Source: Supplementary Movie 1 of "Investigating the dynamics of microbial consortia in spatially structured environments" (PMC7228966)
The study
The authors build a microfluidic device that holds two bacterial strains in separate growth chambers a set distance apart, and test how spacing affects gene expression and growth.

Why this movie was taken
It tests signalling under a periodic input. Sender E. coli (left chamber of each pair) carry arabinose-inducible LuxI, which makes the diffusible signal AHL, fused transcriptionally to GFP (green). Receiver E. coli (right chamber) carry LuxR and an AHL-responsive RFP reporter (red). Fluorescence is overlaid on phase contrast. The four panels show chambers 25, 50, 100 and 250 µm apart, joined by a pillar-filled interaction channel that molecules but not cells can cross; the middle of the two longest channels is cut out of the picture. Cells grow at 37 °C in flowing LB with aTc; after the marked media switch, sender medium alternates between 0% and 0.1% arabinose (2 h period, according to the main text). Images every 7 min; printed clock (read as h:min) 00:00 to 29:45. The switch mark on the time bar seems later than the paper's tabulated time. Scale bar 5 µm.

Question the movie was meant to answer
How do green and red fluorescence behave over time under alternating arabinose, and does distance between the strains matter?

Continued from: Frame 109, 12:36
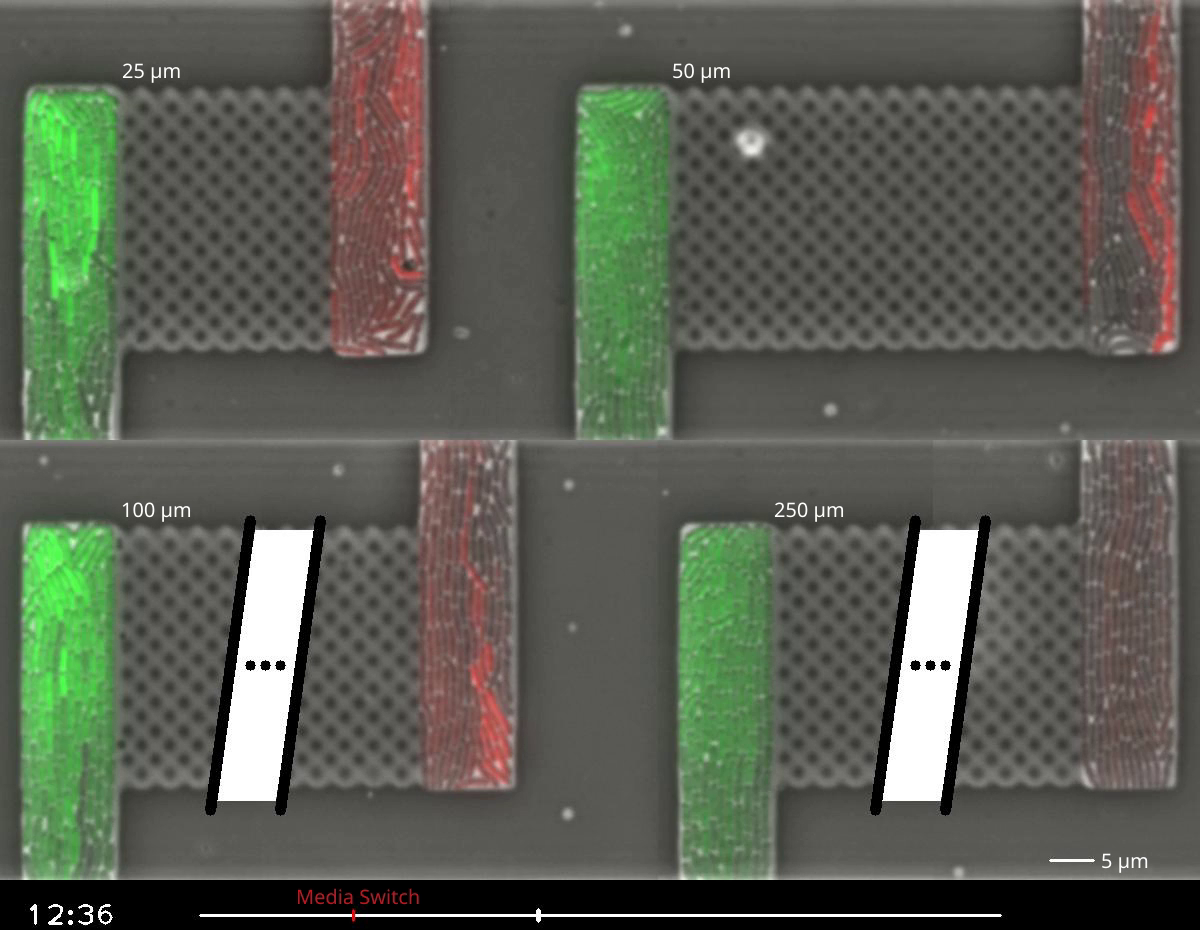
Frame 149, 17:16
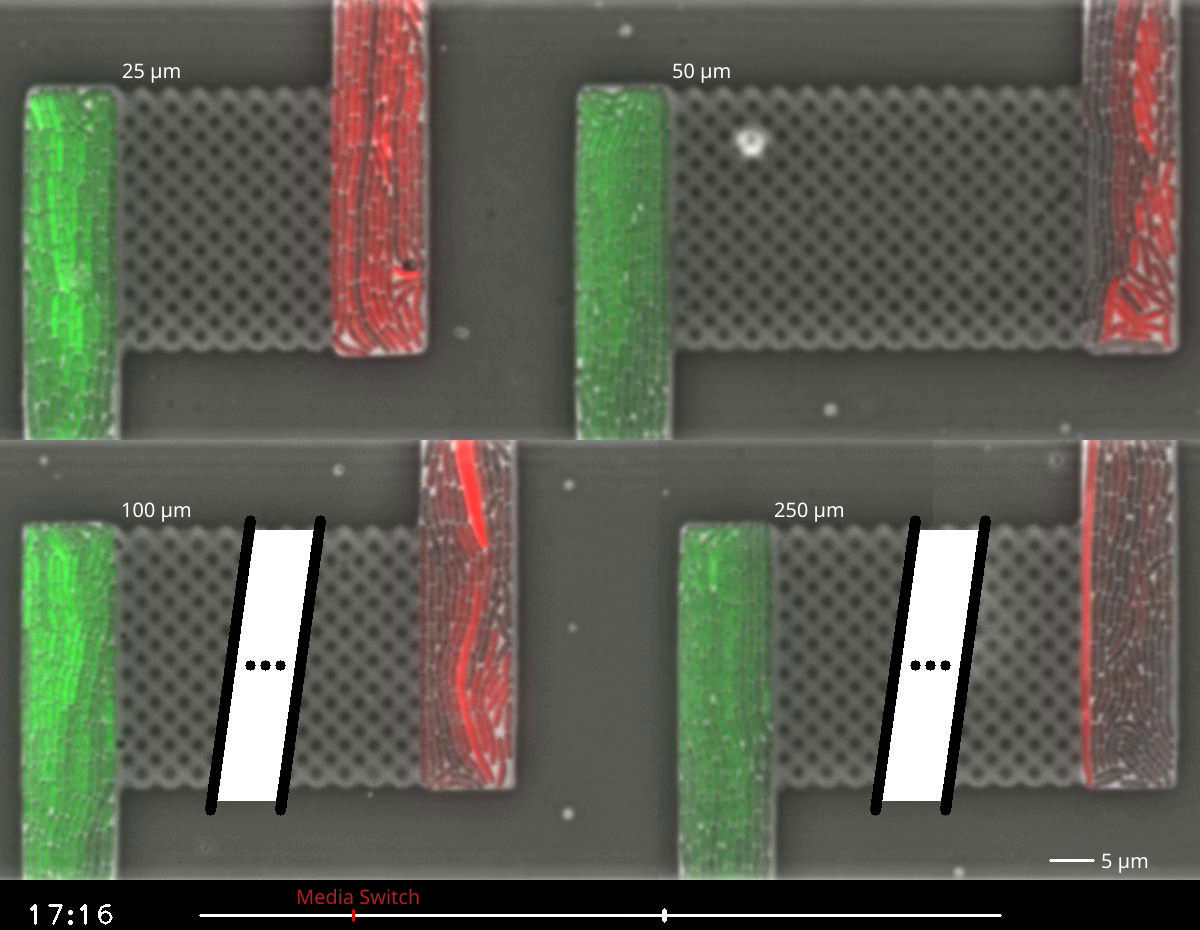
The relay is still locked to the arabinose rhythm. Sender GFP crests again around 16:48–17:02, three 2 h periods after the 10:51–11:05 crest. RFP at 25 µm is high around 15:17–15:31, dips by about 16:13–16:20 as growth and export clear it, and crests again at 17:09, just before this frame. Its troughs and crests have both risen, so each pulse starts from more reporter than the last.

Lineage now shapes receiver output as much as distance does. At 50 µm, the bright lineage spreads into the closed end, whose descendants restock the column, while dark cells have reached the pillars and replaced the thin responding file there. At 25 µm, a dark file runs among responders. Such sharp boundaries cannot come from a smooth AHL gradient, so heritable differences are likely.

Some of the brightest receivers are filaments. At 100 µm, one grew from about 12 to 20 µm between 14:21 and 15:59 without dividing, staying bright through the trough while being carried outward. A broader one brightened with the 15:10 pulse, then stayed bright while its inner pole hardly moved for over 2 h, and a longer one now reaches the closed end. At 250 µm, a similar bright, unbroken cell lines the pillar wall. Filaments inflate the mean signal at these distances; they may form under stress or expression burden.

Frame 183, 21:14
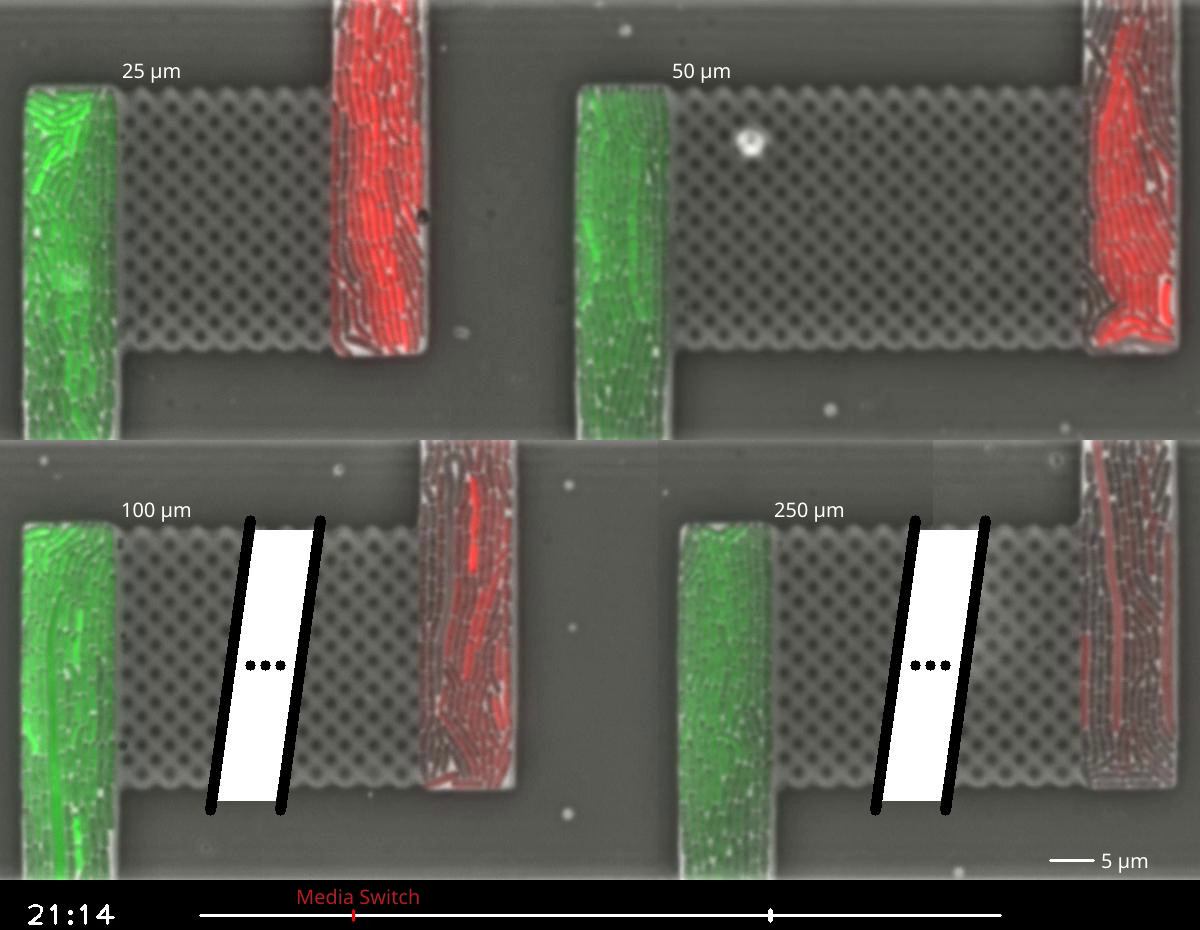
The relay keeps its 2 h rhythm while growth replaces the lineages that distorted its output. Sender GFP dips around 19:43–19:57 and is high again by 20:46–21:00. RFP at 25 µm is high around 19:15–19:29, bottoms out near 20:04–20:11, two periods after the trough at 16:13–16:20, and crests at 21:07, its highest so far, so timing has not drifted.

At 50 µm, responders now fill most of the closed end and much of the column, and the dark pillar-side cells have largely been pushed out, leaving a dark pocket in the pillar-side corner and pale cells along the end wall. RFP there falls and rebounds within the cycle, so this lineage follows the signal. At 100 µm, the filaments persist through the RFP trough but are mostly carried out by 21:00, revealing a weaker response than at 50 µm. Output now falls in order of distance, even though the 100 µm senders outshine the 50 µm ones, but it reached that order through lineage turnover.

The 250 µm filament separates into two pieces by about 18:54; the outer piece bends off the wall, and both dim, which favours a temporary state over fixed mutation. A second dim filament appears along the outer wall. At 25 µm, the rounded cell has been displaced along the outer wall toward the open end and its bright neighbour is gone.

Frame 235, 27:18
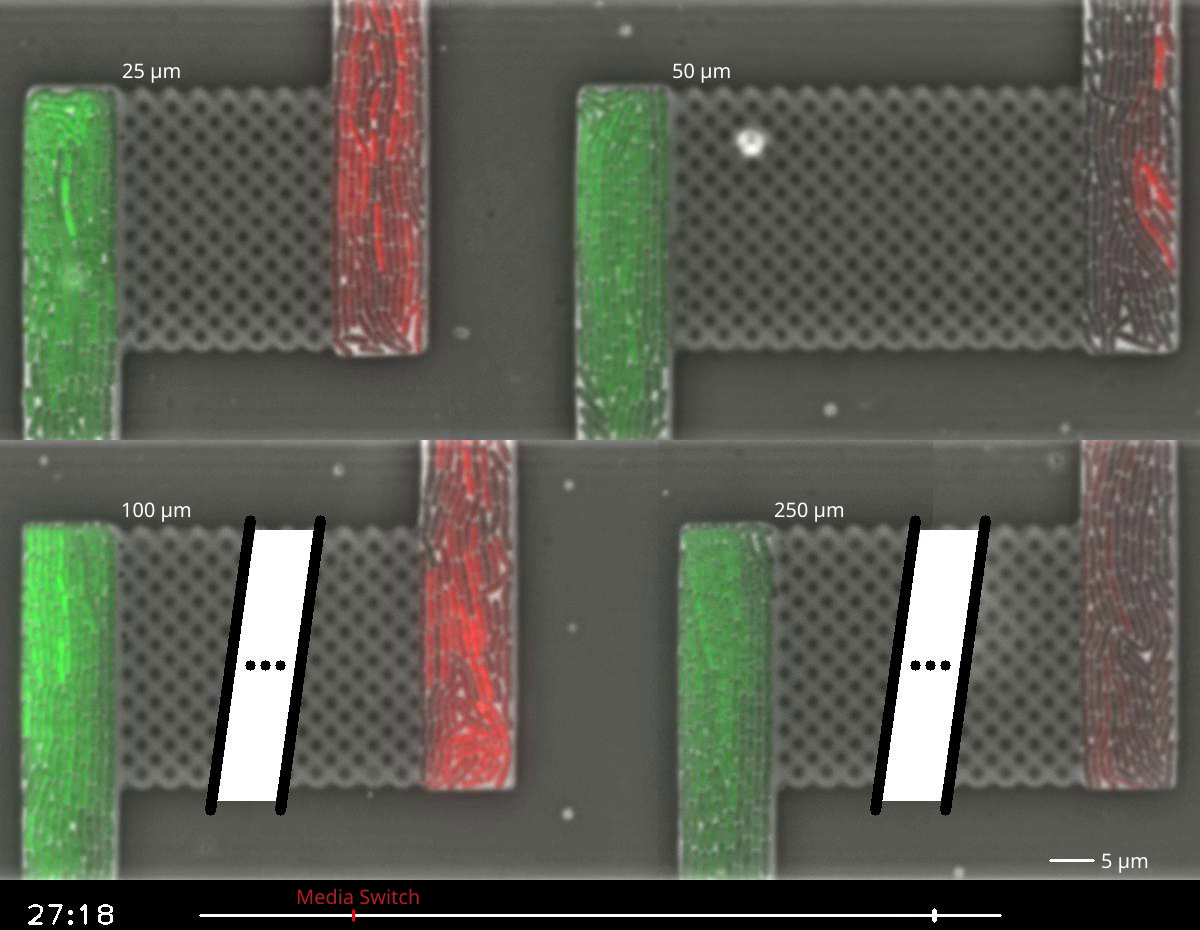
The circuit keeps time while lineage turnover reassigns who answers. Sender GFP bottoms near 25:47–26:01 and is high again by 27:04. RFP at 25 µm troughs around 26:15–26:22, three periods after the 20:04–20:11 trough, and crests at about 27:04–27:11.

This frame falls at nearly the same cycle phase as 21:14, so the changed receiver patterns are not timing. At 50 µm, dark cells now fill the closed end and most of the column. The takeover began at about 22:00 as a dark wedge at the middle of the end wall, probably from the pale cells lying there; it grew outward, split the responders into two flanks, and held most of the column by 24:37, while the pillar-side pocket was carried along the pillars. One responder lineage clings to the outer wall, where a very bright rod that hardly moved sat until about 24:37 before being swept out by 26:43. Cells at the closed end restock the column, so chance can replace a lineage; faster growth of non-expressing cells could help. At 100 µm, ordinary-sized responders now pulse across the chamber, clearly outshining 50 µm and slightly exceeding even 25 µm, so distance does not set the order here. RFP at 250 µm stays weakest, and its filaments are gone. At 25 µm, RFP is patchier and the rounded cell has left.

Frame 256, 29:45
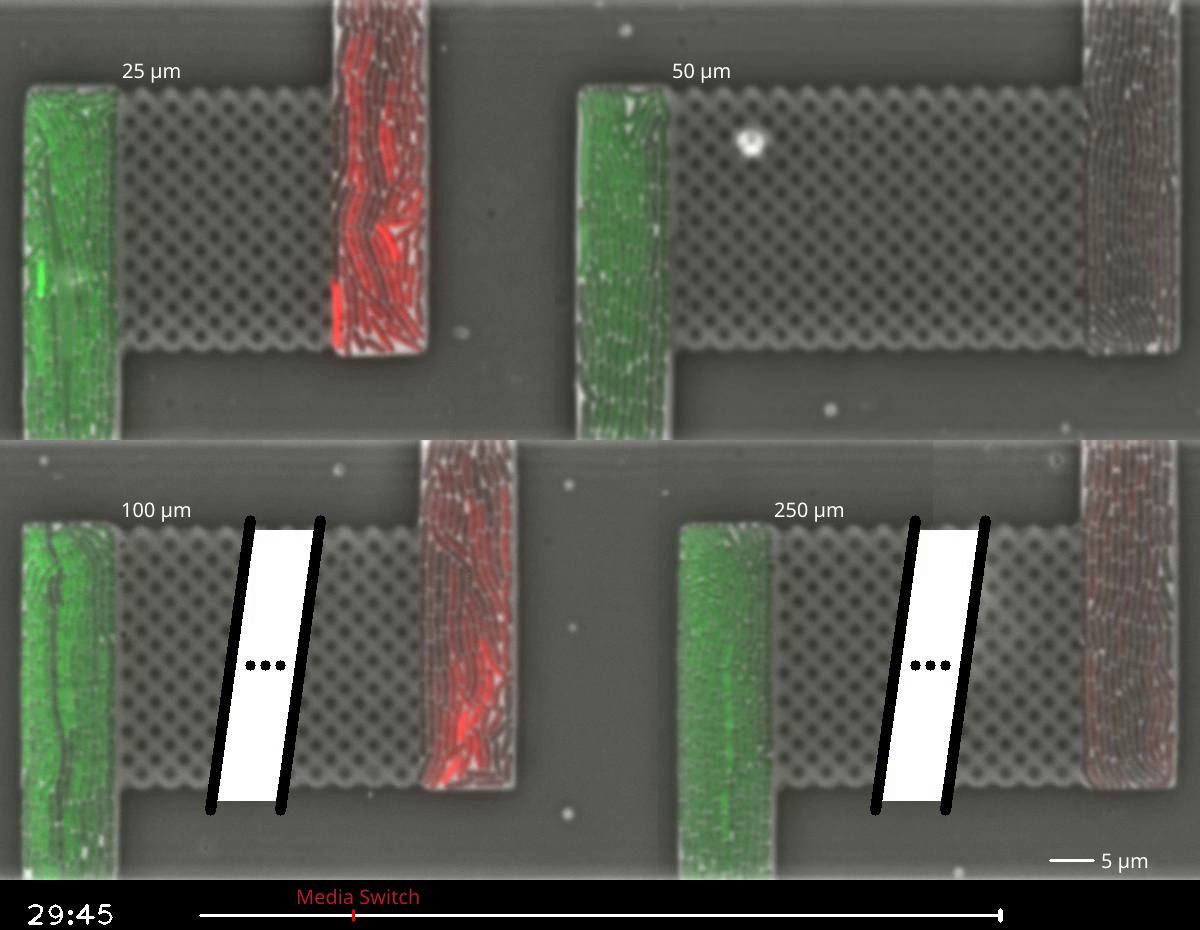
The relay completes one more cycle, but the 50 µm receivers have stopped visibly answering because their last responders have been exported. Sender GFP dips around 27:46–28:07, is high by 28:56 and is falling by 29:45. RFP at 25 µm troughs near 28:21, 2 h after the previous trough, then rises to a crest near 29:31. At 50 µm, the wall-hugging responders slide outward and are gone by about 28:49, leaving almost uniformly dark receivers whose slight residual RFP stays flat through the new sender pulse. They probably lack a working receiver circuit, through mutation or plasmid loss, because AHL still elicits RFP in the more distant receivers.

Dark files also stand out among the 25 and 100 µm senders as neighbours brighten, so probable loss of function affects both strains. At 100 µm, the strongest responders narrow to a closed-end patch; RFP at 250 µm stays weak but even, no longer the weakest.

Overall, timing survives at responsive distances; distance probably weakens AHL, but unequal sender strength and lineage turnover can override its effect on output.

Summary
Two E. coli strains are coupled one way: arabinose induces LuxI and GFP in senders, and LuxI's AHL diffuses to receivers, where LuxR activates RFP. Until about 04:33 the strains mainly grew. Lone senders at 100 and 250 µm filled their chambers, and receivers lost faint inherited RFP through dilution and export. Packed colonies then became conveyors, with closed-end cells pushing the rest outward; slanted streaks in the 25 µm sender kymograph show this flow. Sender GFP was traceable by 05:43–05:50 and receiver RFP from 06:04. GFP then pulsed about every 2 h, twelve times, without obvious drift. RFP at 25 µm followed 20–25 min later, its crests climbing until 21:07, with troughs near 16:16, 20:08, 26:20 and 28:21, as growth and export probably cleared reporter between pulses. Lineages increasingly shaped output. At 50 µm, responders spread by 21:14, dark cells spread from the end wall from about 22:00, and the last visible responders left by 28:49.

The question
The movie answers timing clearly and distance only partly. GFP follows the 2 h rhythm in all senders, and RFP follows at each distance while responders remain. The mean lag is about 23–29 min at every distance, so spacing adds little delay, within about one 7 min frame. Amplitude is less certain. Average RFP is highest at 25 µm, then 100, 50 and 250 µm. Sender GFP is unequal too: the 25 and 100 µm senders are similar and bright, the 50 and 250 µm senders similar and dimmer. Within each similar pair the farther receivers are dimmer on average, as expected if AHL falls with distance. Yet 100 µm outshines both 50 and 25 µm at 27:18, and 50 µm is nearly dark at 29:45. With one chamber pair per distance, unequal senders and shifting lineages, amplitude cannot be assigned to distance alone.

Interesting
1. Receiver lineages replaced one another at 50 µm: responders spread by 21:14, then a dark wedge grew from the middle of the closed end and split them. The reversal suggests that position at the closed end matters, even if non-expressing cells grow faster; in other E. coli, plasmid-free cells can overgrow plasmid bearers without selection [PMC3061898]. Replacement is clear; its cause is not. Sequencing, plasmid counts and added AHL on recovered cells would test loss of function, and mixed colonies would test fitness.

2. Filaments at 100 µm (about 14:21 to 21:00) and 250 µm (about 16:06 onward) became far brighter than their neighbours and stayed bright through RFP troughs. One grew from about 12 to 20 µm in 98 min without dividing; stress, expression burden or extra plasmid could explain them. Growth without division is clear, the reason a guess. An SOS reporter, plasmid labelling and single-cell elongation rates would separate these.

3. Sender GFP was strongest toward the closed end at first induction (06:25) and at later crests, roughly twice its open-end level, and kymograph streaks generally steepen toward the open end, so closed-end cells move outward more slowly. Longer residence, or slower growth and dilution, could retain reporter there. Confidence is moderate; arabinose access is an alternative. Cell tracking, a constitutive reporter and a degradation-tagged GFP would test it.

